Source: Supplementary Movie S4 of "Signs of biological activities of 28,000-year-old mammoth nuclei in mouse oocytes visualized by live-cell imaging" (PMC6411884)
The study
The authors collect nucleus-like structures from muscle of a 28,000-year-old woolly mammoth found in Siberian permafrost, inject them into living mouse metaphase II oocytes and follow them by live-cell imaging.

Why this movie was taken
It follows one injected oocyte after chemical activation (strontium chloride and EGTA, with cytochalasin B for 6 h). An earlier movie shows the same oocyte before activation; the caption calls it Movie 5, but the text suggests Movie S3. The oocyte's own metaphase II chromosomes were not removed, so mouse and mammoth chromatin share one cell; no label in the frames says which is which. Panels: H2B-mCherry, chromatin (top left); EGFP-EB1, microtubules/spindle (top right); DIC (bottom left); merge, H2B red and EB1 green (bottom right). Spinning-disk confocal, 51 planes 2 µm apart, every 4–5 min. Clock (h:min) runs from 00:00 to 11:16. No scale bar.

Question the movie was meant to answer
What happens to the injected mammoth chromatin, the oocyte's own chromosomes and the microtubules after activation?

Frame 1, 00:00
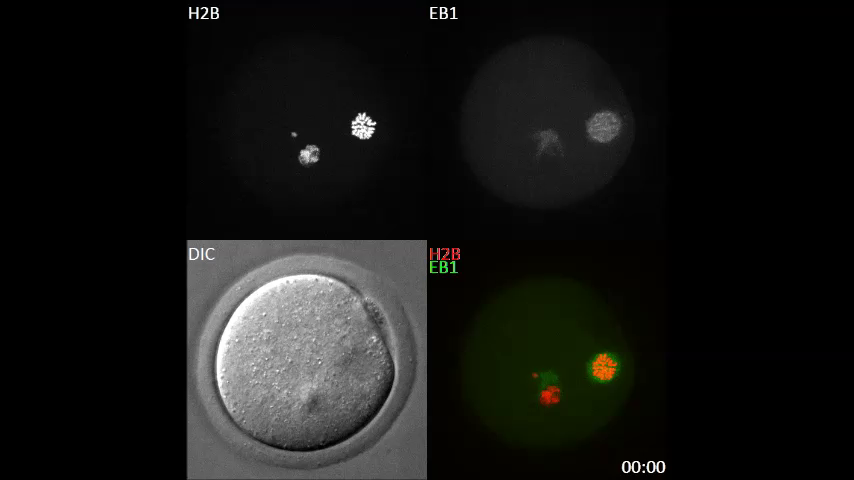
The cell is a mouse oocyte held at metaphase II, where high CDK1-cyclin B activity keeps chromosomes condensed and Emi2 restrains the APC/C. Normally, strontium drives calcium rises that lift this block; cyclin B and securin are destroyed, sister chromatids separate, and chromatin is rebuilt into pronuclei. Cytochalasin B blocks actin-dependent polar body extrusion, so both chromatid sets should stay inside. The experiment asks whether ancient chromatin can join this programme using the oocyte's histones, tubulin and nuclear-envelope components.

At the start of the clock the oocyte still looks arrested. Its own chromosomes are the rosette of distinct, bright H2B bodies near the cortex, enclosed by a round EB1-rich spindle apparently seen end-on. The mammoth material is almost certainly the dimmer, lobed H2B mass deeper in the cytoplasm. In the earlier movie of this oocyte that mass starts faint and roughly doubles its H2B signal in under three hours, as expected if it binds histone made by the oocyte, and the small fragment nearby breaks away from it within about half an hour. The first extra EB1 array there forms at the fragment, not over the whole mass. Now a faint, splayed EB1 array lies between fragment and mass, so microtubules are growing there without forming a clear bipolar spindle. The mass shows no individual chromosomes. The smooth cell surface inside its zona pellucida suggests an intact oocyte; the granular body beneath the zona is probably the first polar body remnant.

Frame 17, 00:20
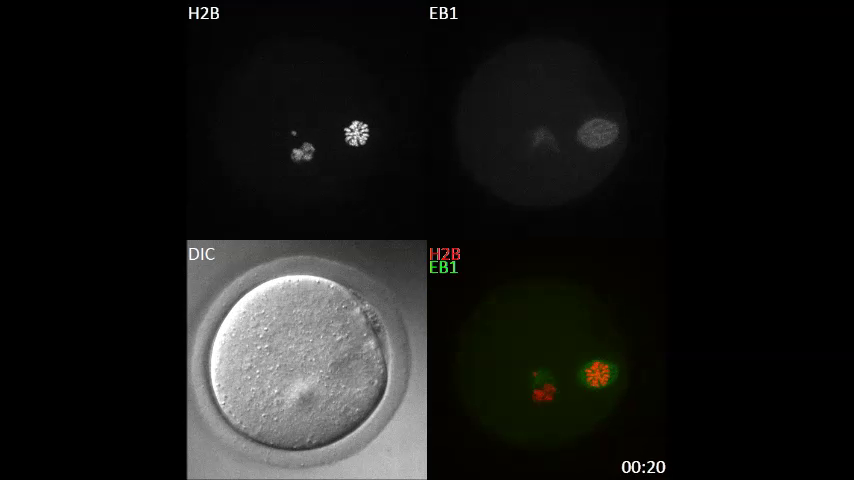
The oocyte's own spindle is the part that is changing. Its EB1 outline passes gradually from round to oval over these 20 minutes, lengthening mainly along the axis that points to the nearby cortex. The H2B-labelled chromosomes remain condensed and gathered in one rosette, now more clearly arranged as radial spokes, and no separated sister sets are visible. The spindle may be starting to tilt, or elongating as activation lowers CDK1 activity and anaphase approaches. Because it was seen nearly end-on, separation along the line of sight could also be hidden in this view, so anaphase onset cannot be called or excluded.

The presumed mammoth chromatin does not follow this change. It stays a compact, lobed mass with its small fragment, and the splayed EB1 array beside it has not become bipolar, so it still lacks an organised spindle. H2B dims in both chromatin sets, which suggests bleaching or display scaling rather than histone loss. The cortex shows no polar body outgrowth.

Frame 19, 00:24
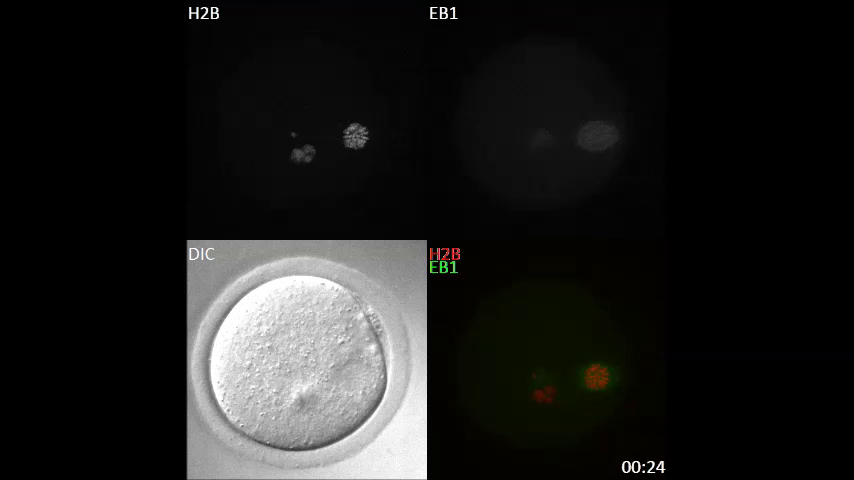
The oocyte's spindle is most simply read as continuing to tilt. In four minutes the clean radial spokes of H2B bodies give way to a finer, more crowded pattern, with many short bars lying roughly along the long axis of the still-oval EB1 spindle. That is how condensed chromosomes on a metaphase plate look when the plate turns from end-on toward an oblique view. The group keeps about the same size and no gap divides two sets, so nothing here requires cohesin to have been cut; very early anaphase, with sister sets overlapping in projection, is only a remaining possibility.

The presumed mammoth chromatin keeps its lobed mass and separate fragment, with no sign of individual chromosomes or of separation. The EB1 array beside it looks fainter, but H2B and EB1 dim throughout the cell as DIC brightens, so this probably reflects imaging rather than microtubule loss, and the finer chromosome pattern should be read with the same caution. The cortex remains smooth, with no polar body outgrowth.

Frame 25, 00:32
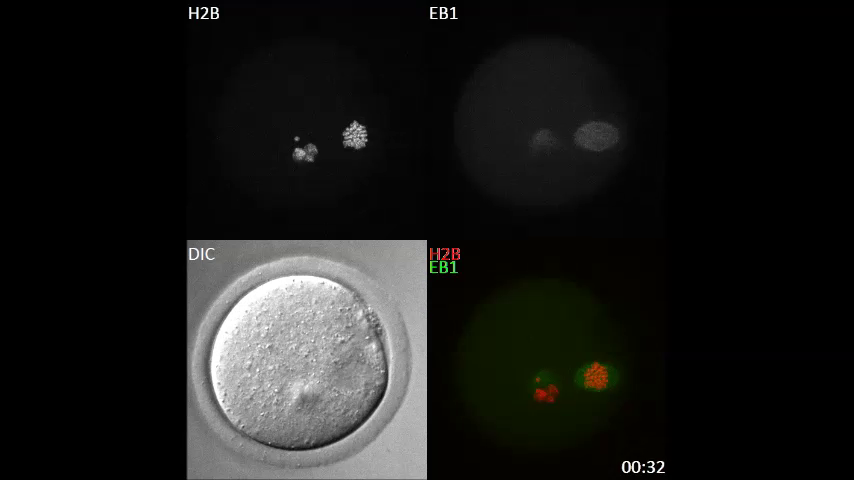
The oocyte's own chromosomes still sit together inside one spindle, which goes on turning. Eight minutes on, the H2B bodies are short, crowded rods roughly parallel to the long axis of the EB1 spindle, with no gap between two sets. The group is now slightly narrower along that axis than across it, as expected if a metaphase plate is tilting from end-on toward side view. The spindle is at most slightly longer. Sisters just beginning to part could still overlap in projection, but nothing favours that reading.

The presumed mammoth chromatin remains a lobed mass with a separate compact fragment, and no individual chromosomes emerge. The EB1 array beside it is clear again as a rounded cap at the fragment, so its microtubules persist but show no bipolar organisation.

H2B and EB1 both recover after dimming further at 00:28, so the earlier fading was mainly imaging rather than bleaching. The cortex shows no polar body outgrowth.

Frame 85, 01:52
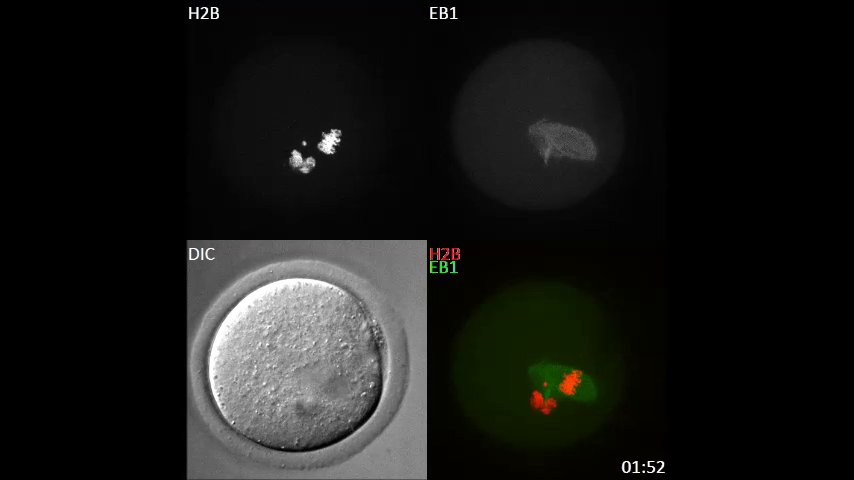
The oocyte's own spindle has turned side-on, moved inward from the cortex and joined the EB1 array beside the presumed mammoth chromatin. Its chromosomes now form a single edge-on plate across a clearly bipolar spindle, so the change since the start was a turn of the whole spindle. With no sister separation or polar body outgrowth, exit from metaphase II is not yet visible.

The mammoth fragment, rather than the large mass, sits at the heart of the neighbouring array. From about 00:56 it lies inside the microtubules, which tighten by 01:12-01:36 into a narrow bundle tapering toward both ends, a small spindle-like array without a chromosome plate. The oocyte spindle's inner pole reaches it by about 01:04, and the two are one continuous array by about 01:40, with an EB1-rich branch still running to the mass at 01:52. Cytochalasin B probably weakens the actin-dependent hold that normally keeps the spindle at the cortex. Motors and crosslinkers such as dynein and kinesin-5 may then draw the arrays together, although the frames cannot show these forces.

The mammoth mass opens its lobes and lengthens by about half, but forms no chromosomes.

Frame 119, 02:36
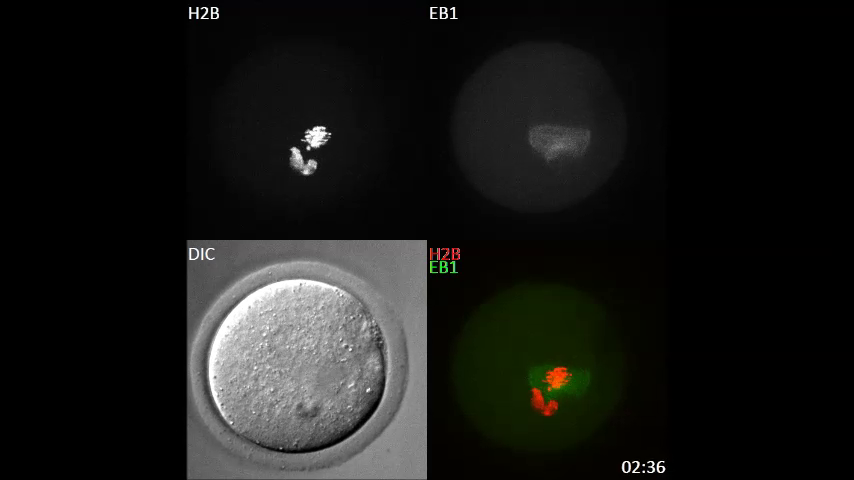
The oocyte has absorbed the neighbouring EB1 array into its own spindle, and the chromosomes have moved inward with it, closer to the presumed mammoth mass. The branch seen at 01:52 shrinks to a stub by 02:12. By 02:36 one broad, somewhat shorter spindle remains, with a bulge facing the mass. Microtubule crosslinking and sliding probably drove this fusion.

The oocyte chromosomes stay in one group, but between 02:28 and 02:36 their rods spread along the spindle axis and the plate loosens. Early sister separation or plate tilt could explain this; without a gap, anaphase remains unproven. Other strontium-activated mouse oocytes begin anaphase about 70 minutes after activation (PMC6680117), so exit seems late if the clock starts near activation. The disturbed spindle need not be the cause: in two other injected oocytes of this study, one with elephant and one with mammoth chromatin, the sets part only around 02:50-03:15.

The mammoth mass unfolds into a smooth V, roughly twice its starting length, still outside the spindle and without chromosomes. Its fragment follows the merged microtubules to the spindle's near side, swings down against the tip of the mass at 02:20-02:24, then moves to the plate's edge by 02:36. Such movement suggests transport along spindle microtubules rather than stable capture, though attachment is not shown.

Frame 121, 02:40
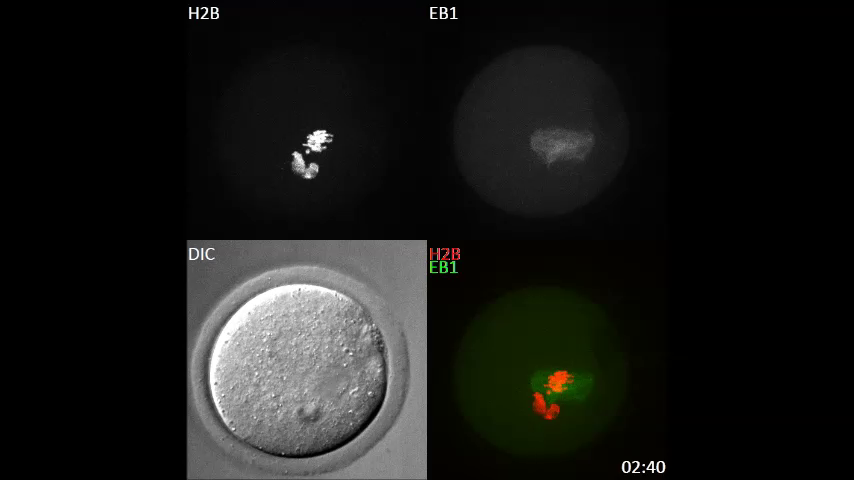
The oocyte's own chromosomes remain in one loosened group inside the shared spindle, so these four minutes bring no clear entry into anaphase. The H2B rods look slightly more staggered along the spindle axis, with the side nearest the mammoth mass lying closer to the inner pole, but no continuous gap divides two sister sets. Uneven pulling on a disturbed plate, tilt or very early separation would all fit.

The spindle keeps its length, and its EB1-rich bulge still points toward the presumed mammoth chromatin, now ending in a slightly sharper tip. Some microtubules therefore probably still reach toward the mass, though no attachment is shown. The mass remains a smooth V without individual chromosomes. The small H2B dot, which is the mammoth fragment followed from the start, stays between the plate's edge and the mass while the whole oocyte drifts slightly. No polar body outgrowth appears.

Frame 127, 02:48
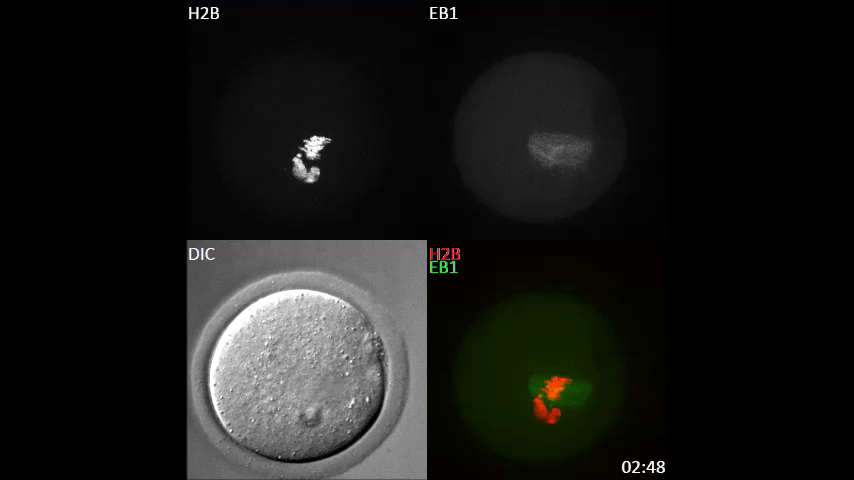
The oocyte's own chromosomes still hold together as one group, but their plate is becoming more skewed. Over eight minutes the H2B rods nearest the presumed mammoth mass shift further toward the inner spindle pole, while those on the far side trail toward the outer pole. Spindle length stays the same and no gap opens between two sister sets. Unequal pulling in a distorted spindle explains this at least as well as early anaphase.

The mammoth fragment, seen as a small H2B dot, leaves the plate's edge and moves toward the inner pole, ending beside the tip of the mass's nearest arm. It has now been at that tip, moved to the plate and come back, so the plate had not captured it firmly. Poleward transport along microtubules is possible, as is a physical link to the mass.

The spindle's pointed bulge flattens, probably as its microtubules shorten or are bundled inward. The mass, still without individual chromosomes, now touches or overlaps the spindle's inner end in projection; attachment is unproven.

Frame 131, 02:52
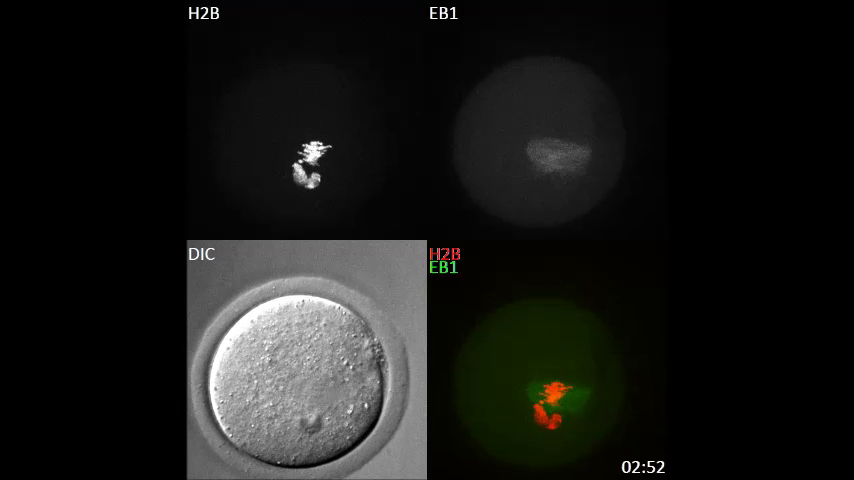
The oocyte has still not visibly separated its sister chromatids. Over these four minutes its H2B rods look a little finer and more frayed, with dark slits between them running along the spindle axis and a few tips reaching further toward either pole. The group keeps its skew and roughly its overall extent, and no gap divides two sets. Microtubules pulling chromosomes unevenly in both directions would explain this, as would sisters only beginning to part. The EB1-labelled spindle has not lengthened, so there is no sign of anaphase spindle elongation.

The presumed mammoth mass keeps its V shape, and the small H2B dot stays between its nearest arm and the plate, with no further poleward movement. The dot, mass and spindle shift together as the whole oocyte drifts, so their close spacing is stable, but this does not show that they are attached. No polar body outgrowth or nuclear re-formation appears.

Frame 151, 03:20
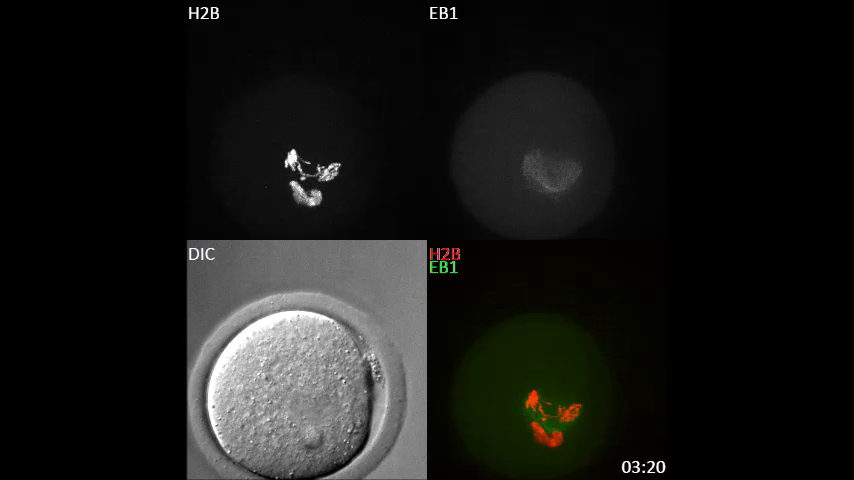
The oocyte has now left metaphase II: its chromosomes split into two sets, clear evidence of anaphase. They first gather into a rounder, tighter group by 03:00-03:04, so the earlier staggering was probably uneven pulling rather than anaphase. The group loosens at 03:08, and two sets are apart by 03:16 and more compact by 03:20. Such rapid parting suggests APC/C activation, securin loss and separase cutting the remaining cohesin.

Segregation is imperfect: H2B-labelled threads and lagging pieces still span the gap, possibly chromatin bridges or poorly attached chromosomes. The spindle bends into a crescent, with EB1 concentrated along its convex side beside the presumed mammoth mass, probably bundled midzone microtubules. The mass stays folded and undivided, with its dot between it and the lagging threads.

The cortex beyond the outer set flattens away from the zona, suggesting some remaining cortical contractility despite cytochalasin B, but no polar body forms.

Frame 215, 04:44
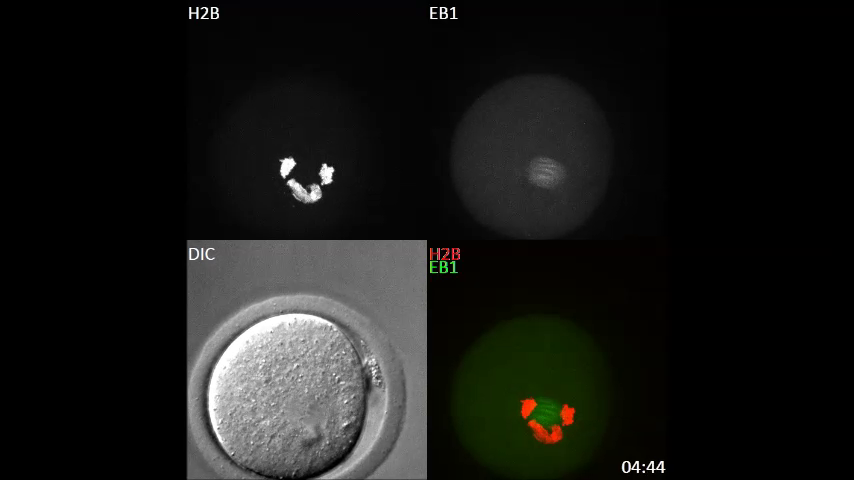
The oocyte finishes segregating its own chromosomes and enters a telophase-like state. The H2B threads spanning the gap at 03:20 are largely drawn in by 03:32, and both sets are compact, bright clumps by 03:48. They were therefore probably lagging arms or thin bridges that resolved, rather than lasting bridges. The sets then stay about as far apart, drawing together only slightly, so little further spindle elongation follows.

The bent EB1 array briefly shows a strand toward the presumed mammoth mass, then reorganises by 04:00 into parallel bundles between the sets, which brighten and persist as a short barrel. This is a central spindle, probably held together by antiparallel crosslinkers such as PRC1.

The small H2B dot joins the oocyte's inner chromosome set. It sits apart from both sets until 04:04, stretches into a rod by 04:12-04:16, touches the set at 04:20 and is absorbed into it by about 04:28, on the side facing the mass. If it is the mammoth fragment, as its path and constant size suggest, a little ancient chromatin has been gathered in with mouse chromosomes; a lagging mouse chromatid is possible, because the dot was briefly hidden among threads at 03:12. The large mass stays undivided, its arms ending close to both sets. The flattened cortex rounds up again without a polar body, as expected with cytochalasin B, and no rounded nuclei have formed yet.

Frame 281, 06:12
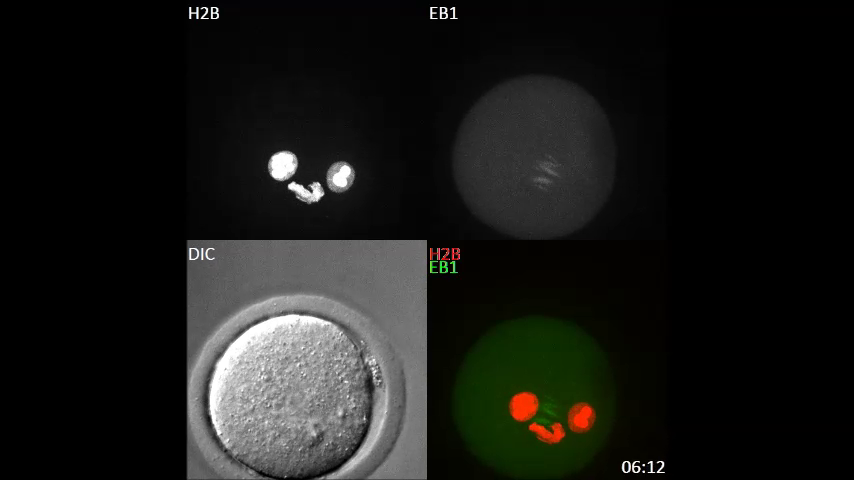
The oocyte has entered interphase, rebuilding its two chromosome sets into pronuclei while leaving the large presumed mammoth mass outside. Until 05:12 both sets stay irregular clumps, the inner one briefly extending a chromatin arm. The outer set rounds first, by 05:28; both are smooth-edged by about 05:44 and then swell as they move apart. Low CDK1 activity probably lets membranes and pores enclose each set, and nuclear import drives swelling. Inside each nucleus the H2B signal gathers into several very bright bodies that coalesce, leaving two joined lobes in the outer nucleus by 06:12 against a dimmer nucleoplasm. These are probably nucleolus precursor bodies, which in other mouse zygotes form as many small droplets and fuse into one (PMC6101414), rather than chromosomes that failed to decondense. Retaining both nuclei fits failed polar body extrusion.

The mammoth mass neither rounds nor swells. Its curled arm touches or overlaps the outer chromosome set in projection from about 04:56 to 05:40, then a gap opens and widens by 06:12, so bulk incorporation did not occur; transfer of a small piece there cannot be excluded. Perhaps damaged chromatin cannot support a functional envelope.

The EB1-labelled central spindle thins to a few bundles, consistent with gradual disassembly.

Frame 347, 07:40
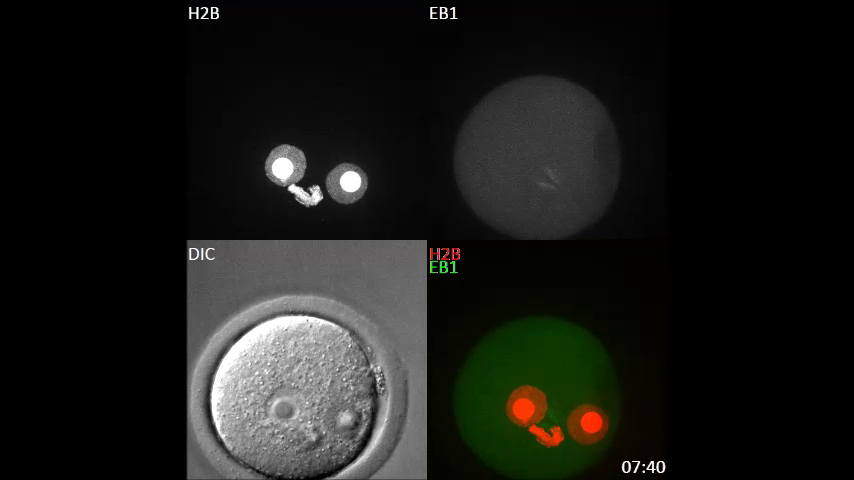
The oocyte is maturing its two pronuclei: both swell by roughly 35% in diameter, and the bright H2B bodies inside each fuse into a single sphere. The outer nucleus's two lobes have merged by 06:16 and the inner nucleus's several lobes by 06:36; after that, growth dominates. DIC shows a smooth round body at each sphere's position, so these are probably nucleolus precursor bodies, which behave like fusing droplets; tagged H2B in excess may enter them, as it enters nucleoli of somatic cells (PMC6165600). The mouse DNA is more likely decondensed in the dimmer nucleoplasm, with some perhaps around the sphere.

The presumed mammoth mass stays folded and neither swells nor forms such bodies. As the inner pronucleus grows, its edge reaches the mass's straighter arm at about 06:48. At the same time a bright H2B patch becomes visible inside that pronucleus, between its sphere and the arm, and a dimmer rim still separates patch from arm. It is therefore not just the arm lying across the nucleus. It lies on the side where the dot was absorbed at 04:20-04:28, so it may contain that chromatin; mouse heterochromatin around the precursor body, normal in one-cell mouse embryos (PMC8321678), would look similar.

The EB1 bundles between the nuclei dwindle to two faint ones, and a short streak near the distant cortex comes and goes, as interphase microtubules replace the spindle remnant.

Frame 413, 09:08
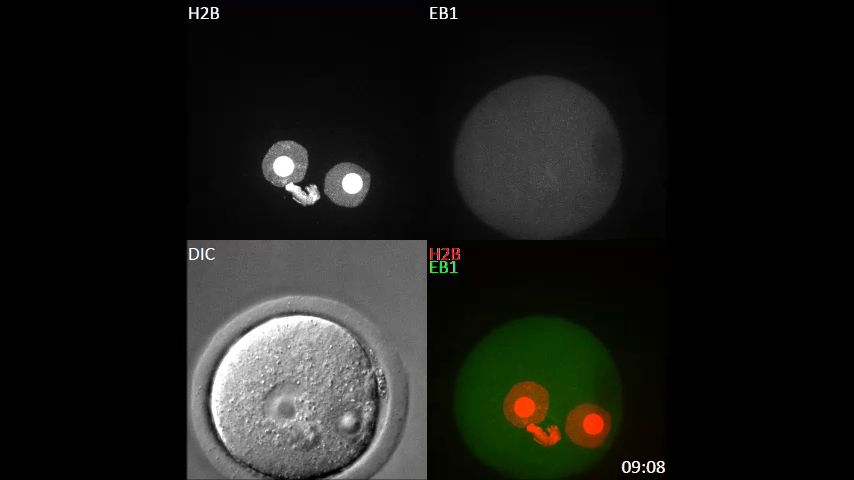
The oocyte stays in interphase, and pronuclear growth slows. Both pronuclei widen by only about 10-12%, against roughly 35% over the previous interval, while their bright H2B spheres stay nearly constant. Nuclear import is probably still expanding the nucleoplasm while the precursor bodies no longer fuse or grow. The once-round envelopes also become slightly angular, perhaps pressed by cytoplasm or cytoskeleton. In other mouse zygotes DNA replication occurs during this pronuclear period, but these markers cannot show it. The two nuclei begin to differ: small bright H2B points appear in the inner nucleoplasm from about 08:30-08:50, while the outer stays uniform.

The EB1-labelled bundles between the nuclei fade to a bare trace by 09:08, so the last of the central spindle is almost gone, with no new spindle or sign of mitotic entry.

The presumed mammoth mass remains folded, neither swelling nor rounding. One arm stays against the inner pronucleus and by about 09:00 overlaps its rim in projection. The bright patch inside persists as the nucleus grows, now next to the arm tip rather than the sphere. That fits lasting contact better than chance overlap, but does not show whether patch and arm are joined; the bulk remains outside.

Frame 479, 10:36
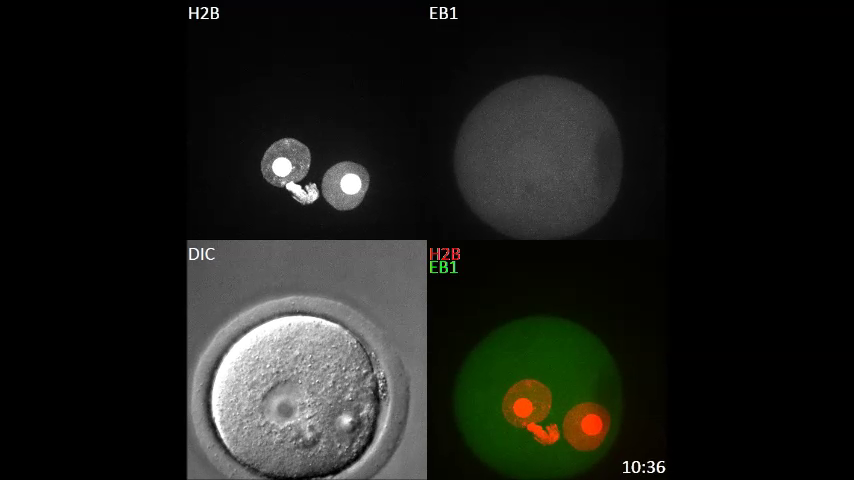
The oocyte remains in interphase, and its two pronuclei are still expanding, but slowly: each widens by roughly 5-7% over these 88 minutes, while the bright H2B spheres stay the same size. The two nuclei diverge inside. In the inner pronucleus the bright H2B points roughly double in extent, near the sphere and rim, while the nucleoplasm between them dims by about a tenth; the outer nucleus stays uniform and its nucleoplasm brightens by about a tenth. The inner nucleus's chromatin is probably gathering into small dense domains, perhaps heterochromatin. Chromosome condensation for mitosis is another possibility, but no threads form and both nuclear outlines remain intact.

The last EB1-labelled trace between the nuclei disappears by about 09:36, completing loss of the visible central spindle, and no new spindle forms.

The presumed mammoth chromatin keeps its folded shape and bright H2B label, without swelling or rounding. One arm still meets the inner pronucleus at the small rim patch, and growth of the outer pronucleus narrows the gap to the mass's other end. Proximity to two functioning nuclei therefore does not bring visible remodelling of the bulk.

